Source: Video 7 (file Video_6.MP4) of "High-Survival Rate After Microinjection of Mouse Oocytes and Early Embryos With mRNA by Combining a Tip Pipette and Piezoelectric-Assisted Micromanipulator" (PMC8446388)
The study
The authors inject liquid samples into the cytoplasm of mouse (ICR) oocytes and embryos at several stages, using a fine-tipped glass pipette with a piezoelectric-assisted micromanipulator, and test how the cells tolerate it.

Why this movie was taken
It demonstrates the procedure at one embryo stage. The study injected mRNA encoding GFP, but this is a transmitted-light view without fluorescence, so nothing here reports GFP. Single panel: embryos, each surrounded by a zona pellucida, lie in a drop of M2 medium on an inverted microscope. The blunt holding pipette enters from the right and the fine injection pipette from the left. The operator may move the dish, pipettes or focus. Frame interval and real duration are not stated. Scale bar 73.5 µm.

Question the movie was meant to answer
How do the embryo and its cells respond to the injection pipette during and just after injection?

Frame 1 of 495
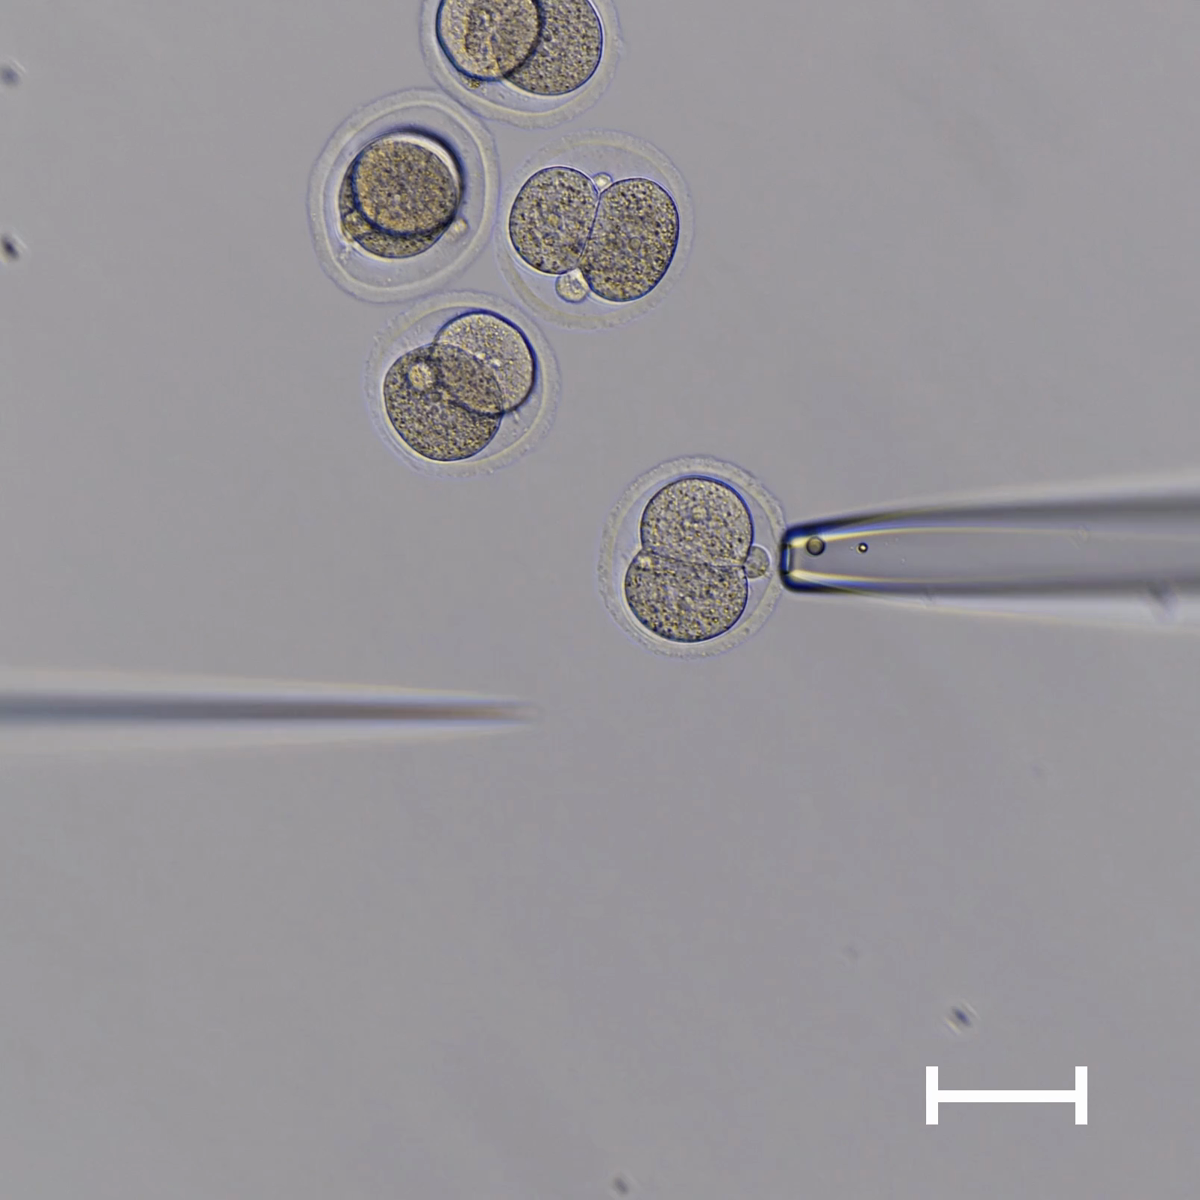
The embryos here have completed their first cleavage, each holding two blastomeres inside a zona pellucida, the glycoprotein coat that keeps the cells together and shields them. Between coat and cells lies the fluid-filled perivitelline space, where a small rounded body beside the cleavage plane of the target embryo is probably a polar body left from meiosis. In mouse embryos generally, the major wave of zygotic genome activation occurs at this stage, and each blastomere can translate injected mRNA with its own ribosomes.

The injection will test two barriers with different mechanics: the tough, elastic zona, and the plasma membrane, a fluid bilayer backed by an actin cortex that can stretch a long way before it breaks. A blastomere survives if it reseals the hole quickly, before calcium influx and loss of cytoplasm kill it; if it fails, it should swell, darken or lyse.

For now the target embryo is intact. Both blastomeres, each roughly 55 µm across, have smooth, rounded outlines, evenly granular cytoplasm and a tight, flat contact with each other. The holding pipette sits at the zona without visibly deforming it, and the injection needle is still well clear, so this is the baseline, with the neighbouring embryos as untouched comparisons.

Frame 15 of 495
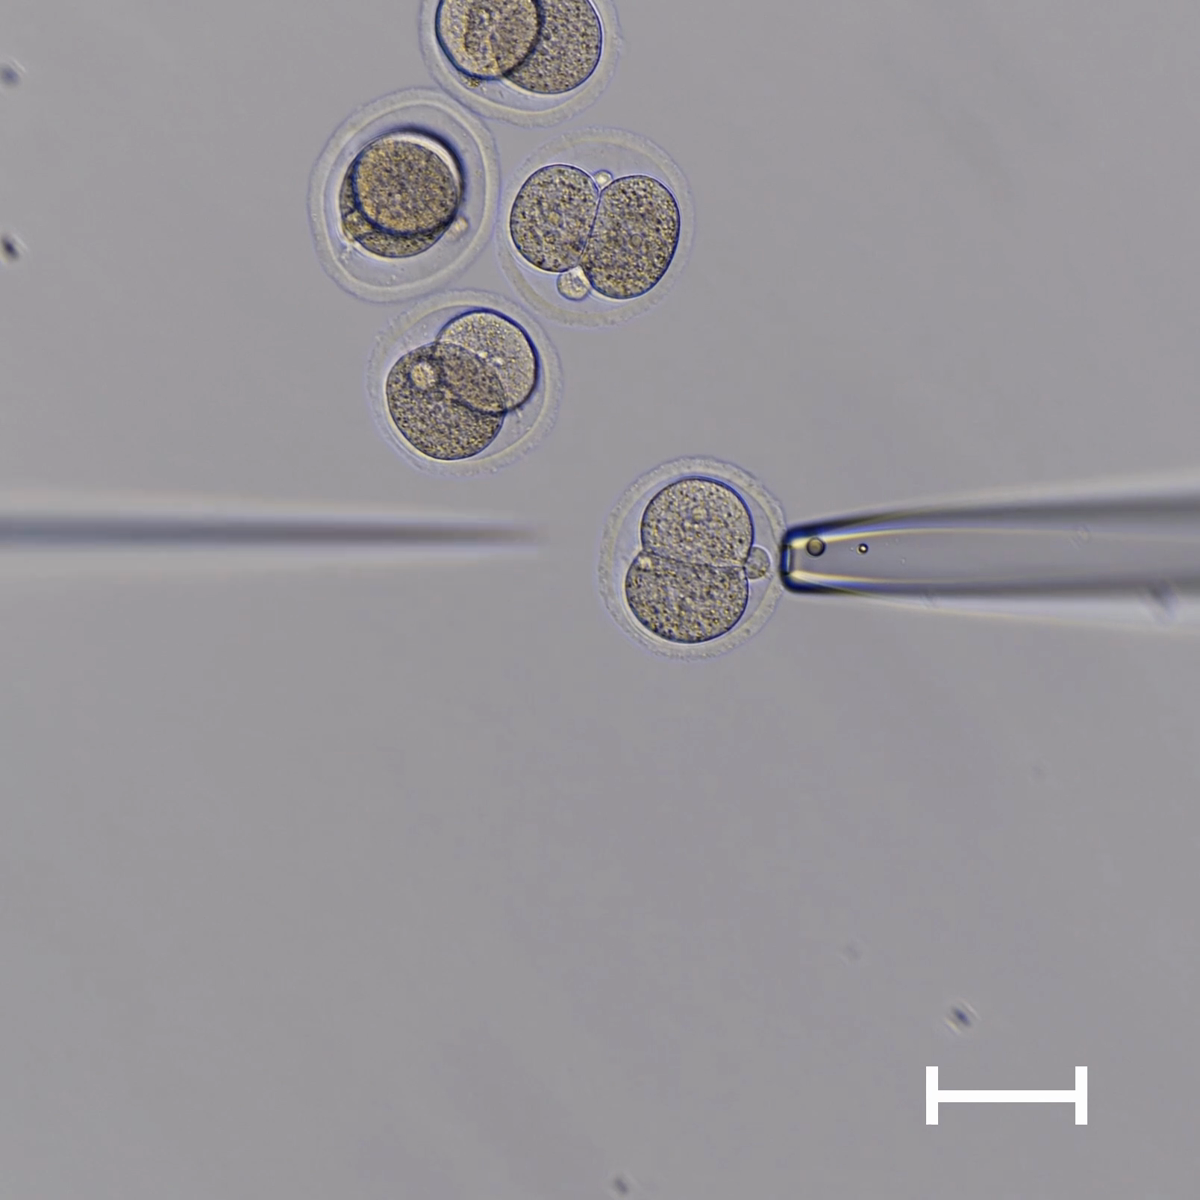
The target embryo has not yet responded because nothing has touched it. Both blastomeres keep their round outlines, granular cytoplasm and flat contact, and the zona is undented. The needle has swung quickly from below to roughly the embryo's level, opposite the holding pipette, but its tip still lies outside the coat and in a different focal plane.

Two neighbouring embryos shift very slightly as the needle sweeps past, probably carried by flow in the medium, while the target stays in place. That fits gentle suction through its zona, though it is weak evidence. Such a hold matters because a free embryo would roll away from the needle instead of letting force build up on its coat. From this approach, the needle points at the upper blastomere near the cleavage plane, on the side away from the probable polar body, although the operator may still re-aim it.

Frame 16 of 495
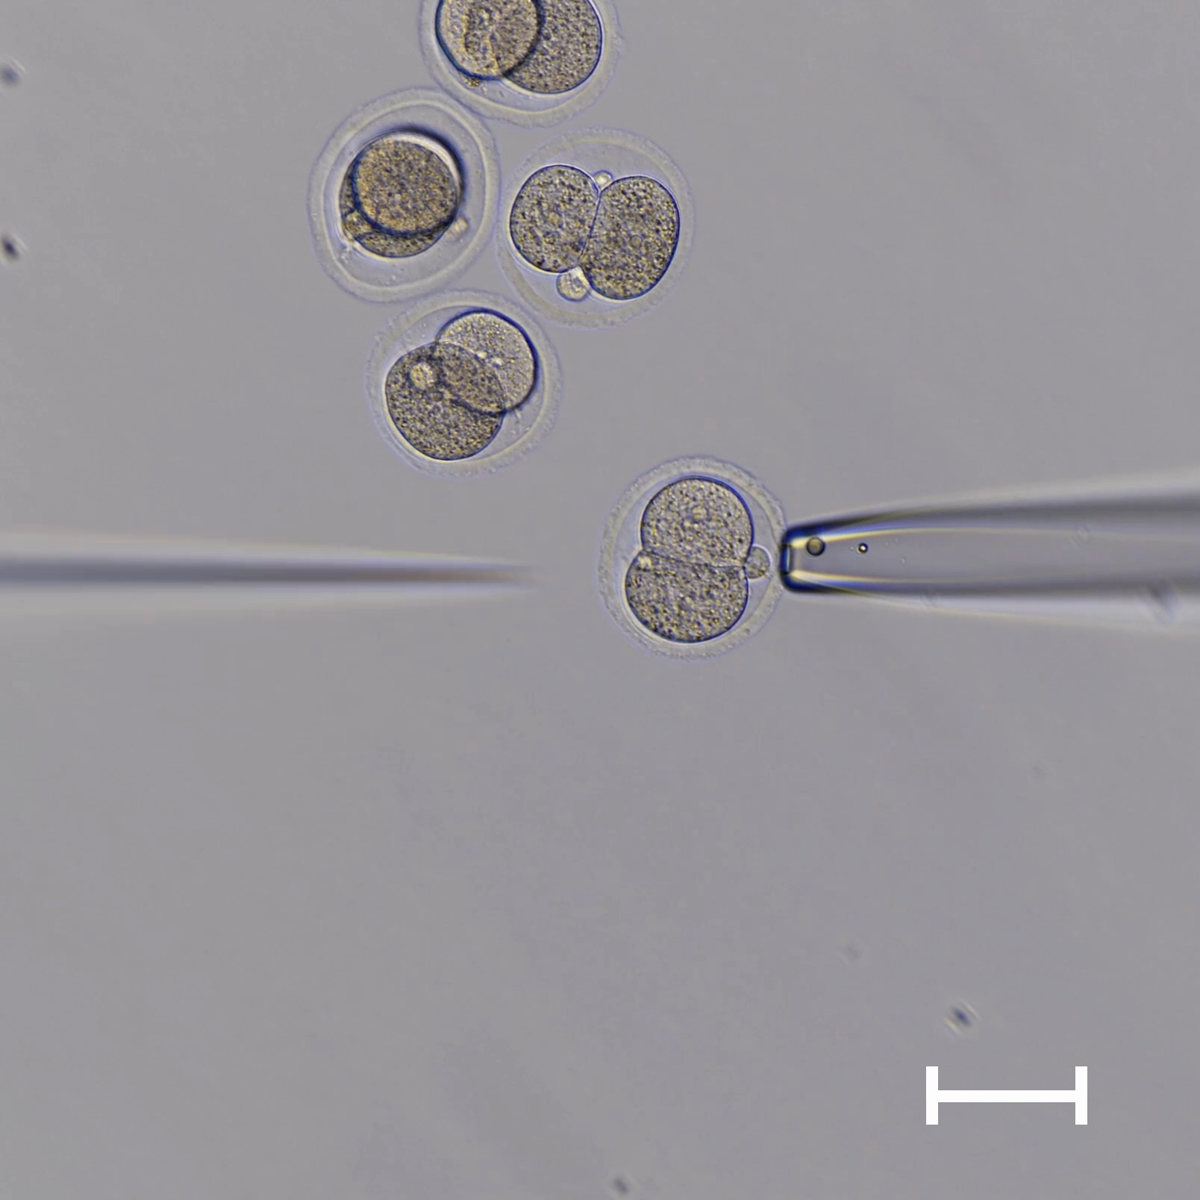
The target embryo is still in its resting state. Both blastomeres stay round, evenly granular and pressed flat together, and the zona shows no dent, so neither barrier has yet been loaded. The neighbouring embryos are essentially still as well, so this smaller needle movement produces no clear flow response.

What changes is the likely target cell: the needle has been re-aimed across the line of the cleavage plane and now points at the other blastomere, the one farther from the neighbouring embryos, superseding the aim I gave earlier. Its tip remains roughly 30–40 µm short of the zona and out of focus, so the aim is provisional. The choice of cell matters less for soluble products than the flat boundary suggests. In mouse two-cell embryos, GFP translated from mRNA injected into one blastomere spread to the sister through an intercellular bridge until about 15 hours after cleavage, whereas mitochondria-bound RFP stayed in the injected cell (PMC8843819). An injected message could therefore mark both cells or only one, depending on the embryo's age and on whether the product can move; this movie gives neither.

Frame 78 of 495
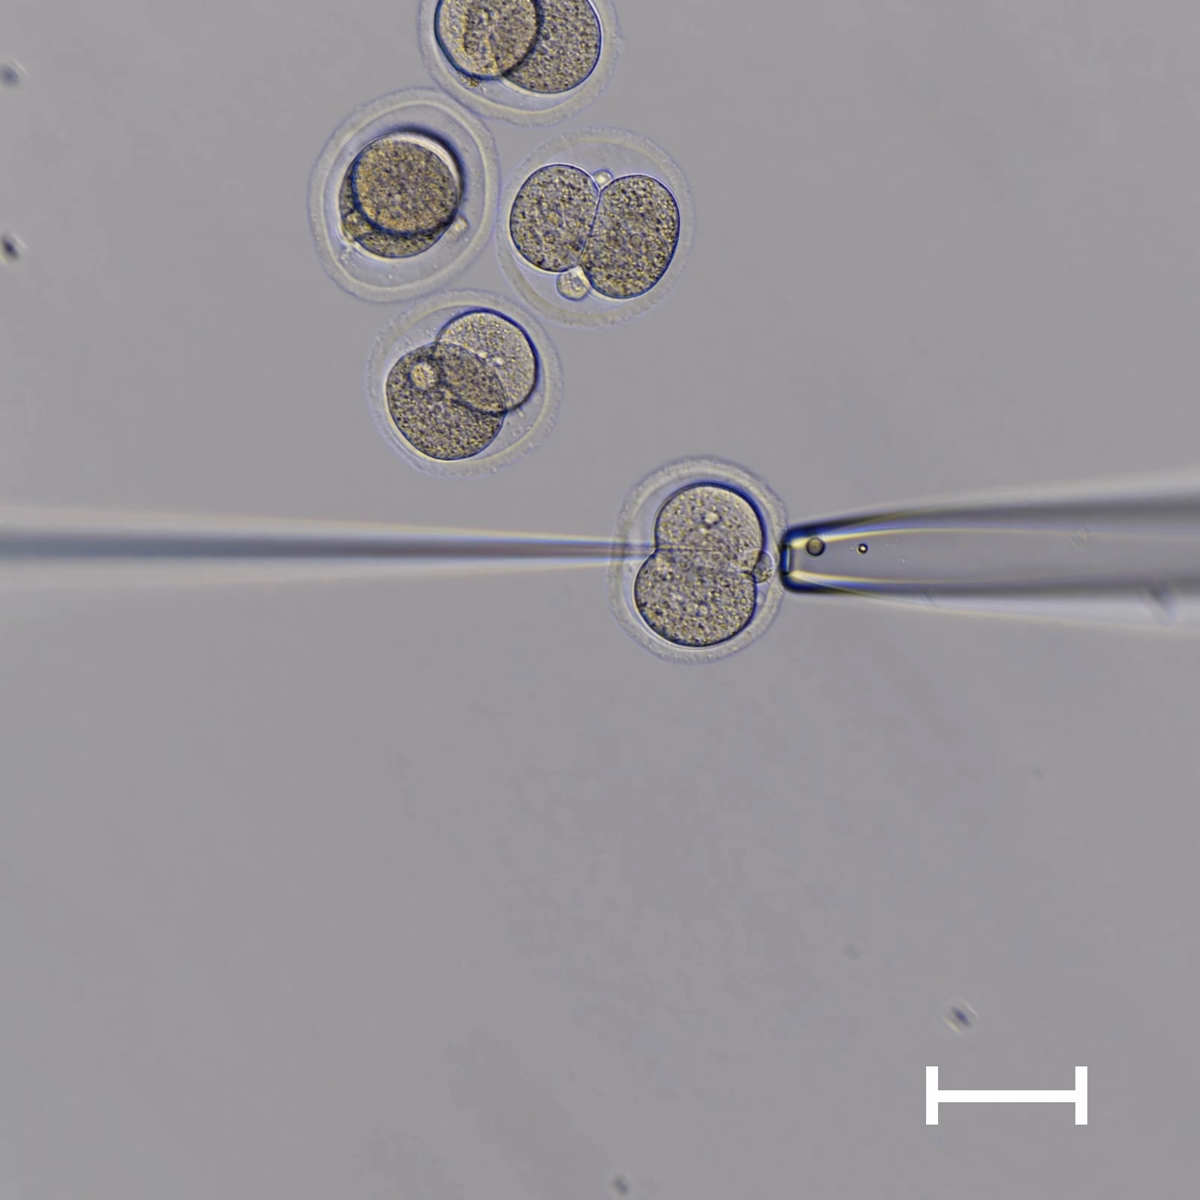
The target embryo now takes its first mechanical load, and coat and cells yield together. As the needle advances through the coat in projection, the zona's near side and flanks and both blastomeres shift about 3–5 µm toward the holding pipette and about 3 µm away from the neighbours, the upper cell slightly more. The zona shows no sharp dent. The probable polar body, lodged beside the holding pipette, moves less than 1 µm along the push, so the cells close up on it. The contact between the cells also looks less crisp, suggesting that the pair has tilted slightly.

The tip no longer aims at the lower cell. It reaches past the furrow as a fine straight line lying about 25 µm inside the outline of the upper blastomere, just above the cell contact. That depth without an inward pocket is what a pierced membrane would give, and it is probably an entry; but a single transmitted-light view could also show a tip lying over or under the cell, so it is not proof. No bolus, swelling, darkening or leakage is evident. The neighbouring embryos are unchanged.

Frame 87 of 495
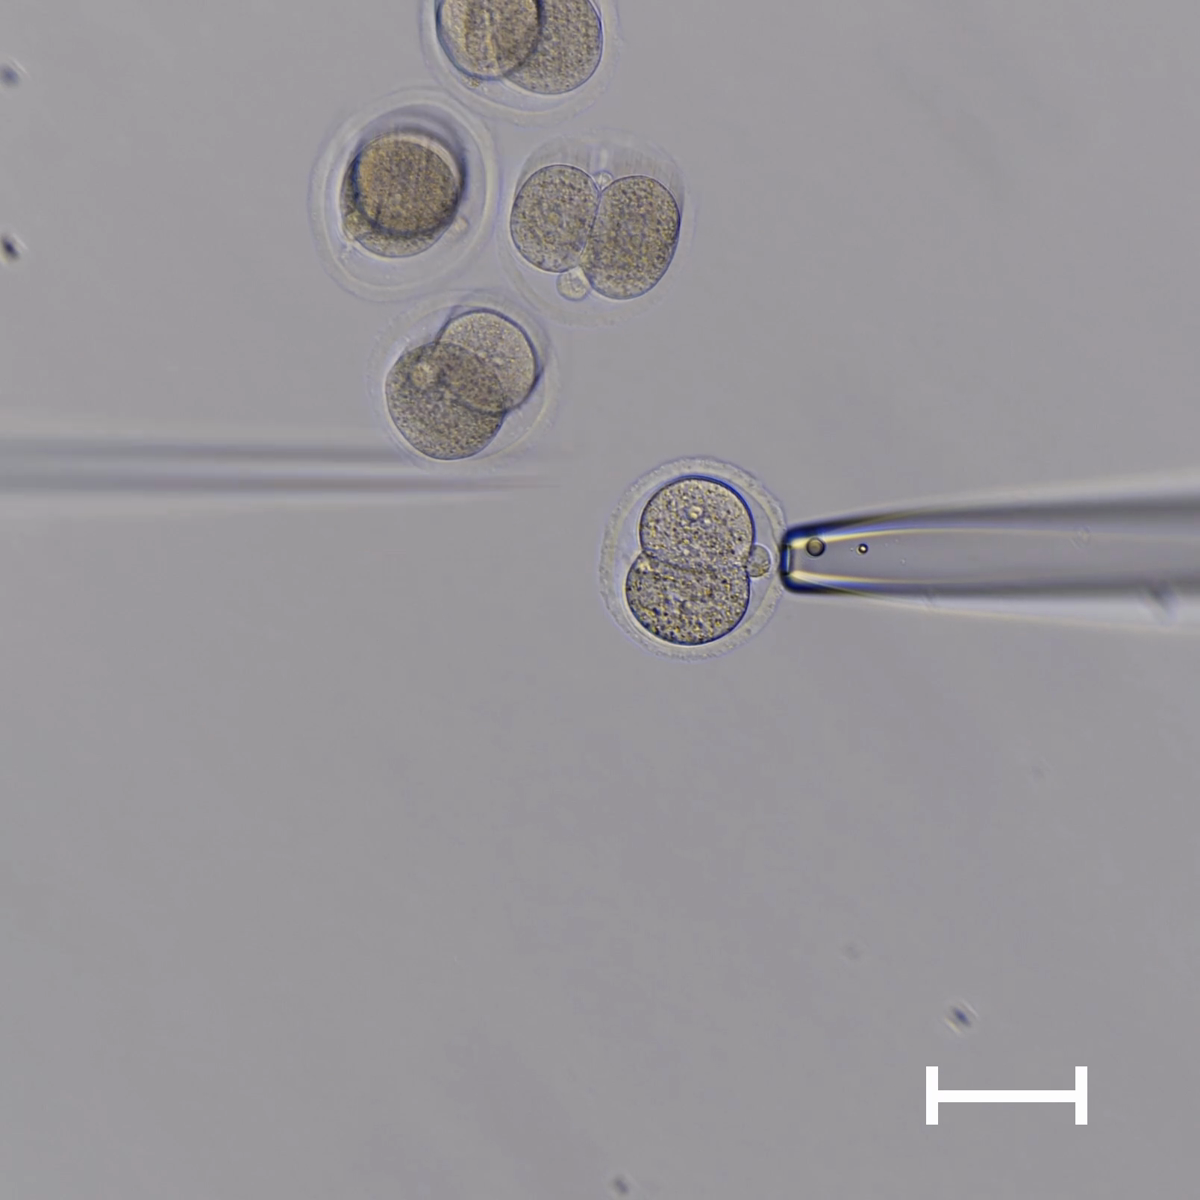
The embryo recovers its shape elastically as the needle withdraws. The fine tip slides back out of the upper blastomere's outline, and over two or three frames coat and cells spring back about 4–5 µm along the pushing axis, close to their unloaded position, while the holding pipette stays put. This recoil occurs while the needle is still backing out, and the embryo barely moves once the tip is clear, as expected if the coat and cell cortex stored the strain and returned it quickly.

The blastomeres move back with the coat, the upper one farther, and their contact is a crisp line again. This supports a reversible tilt rather than loss of adhesion. The upper outline is smooth and closed where the tip lay, and neither cell visibly swells, darkens or spills cytoplasm. If the membrane was pierced, it has probably resealed; if the tip lay over or under the cell, there was no wound. The movie cannot tell these apart: no fluid bolus is visible, so delivery is unproven, and delayed lysis remains possible.

The neighbours' smearing is probably motion or frame blending as the needle swings past, not a cell response.

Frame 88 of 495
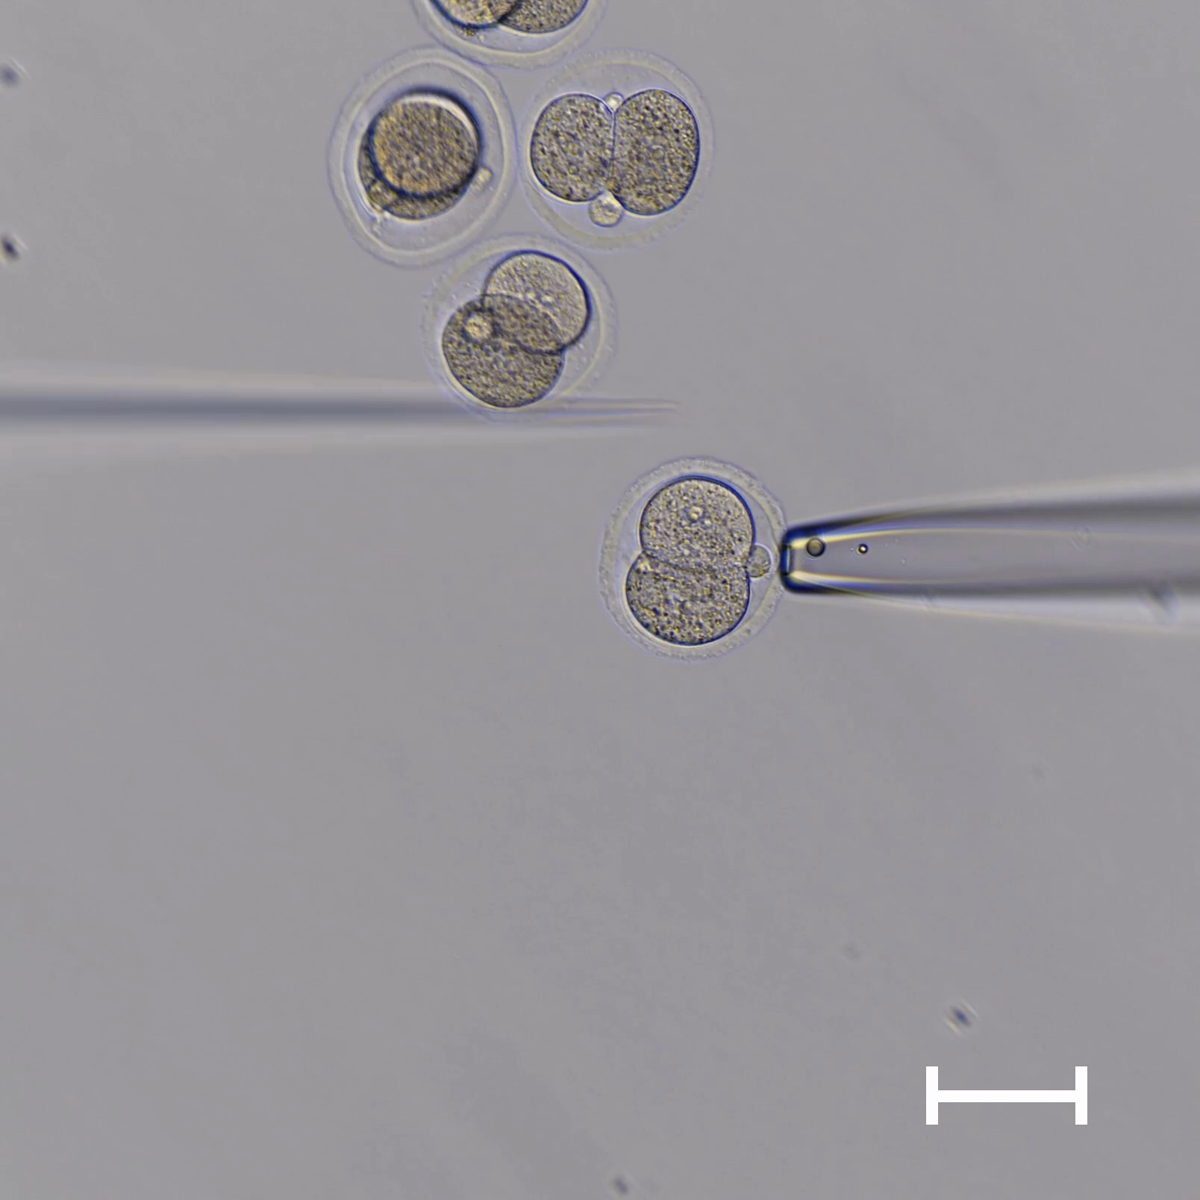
The target embryo stays at rest and stable while its neighbours are carried passively by the needle's sweep. Its zona, blastomere outlines and cell contact are unchanged, with no delayed swelling, darkening or leakage. One frame is too short to rule out slow lysis, however, and whether the membrane was breached remains open.

The neighbours move roughly 20–40 µm from their places before the sweep, by different amounts and in somewhat different directions, and one pair rolls slightly. A dish shift alone would move them all together, so flow probably contributes. The needle may also nudge the closest embryo, whose zona it overlaps in projection. This supports motion as the cause of the earlier smearing. In the pair that rolls, the blastomeres and probable polar body turn together, so the cells are carried along inside the zona rather than moving themselves.

The target's stillness beside this drift strengthens the case for suction through its zona. The needle now lies outside the coat, so no new load is applied.

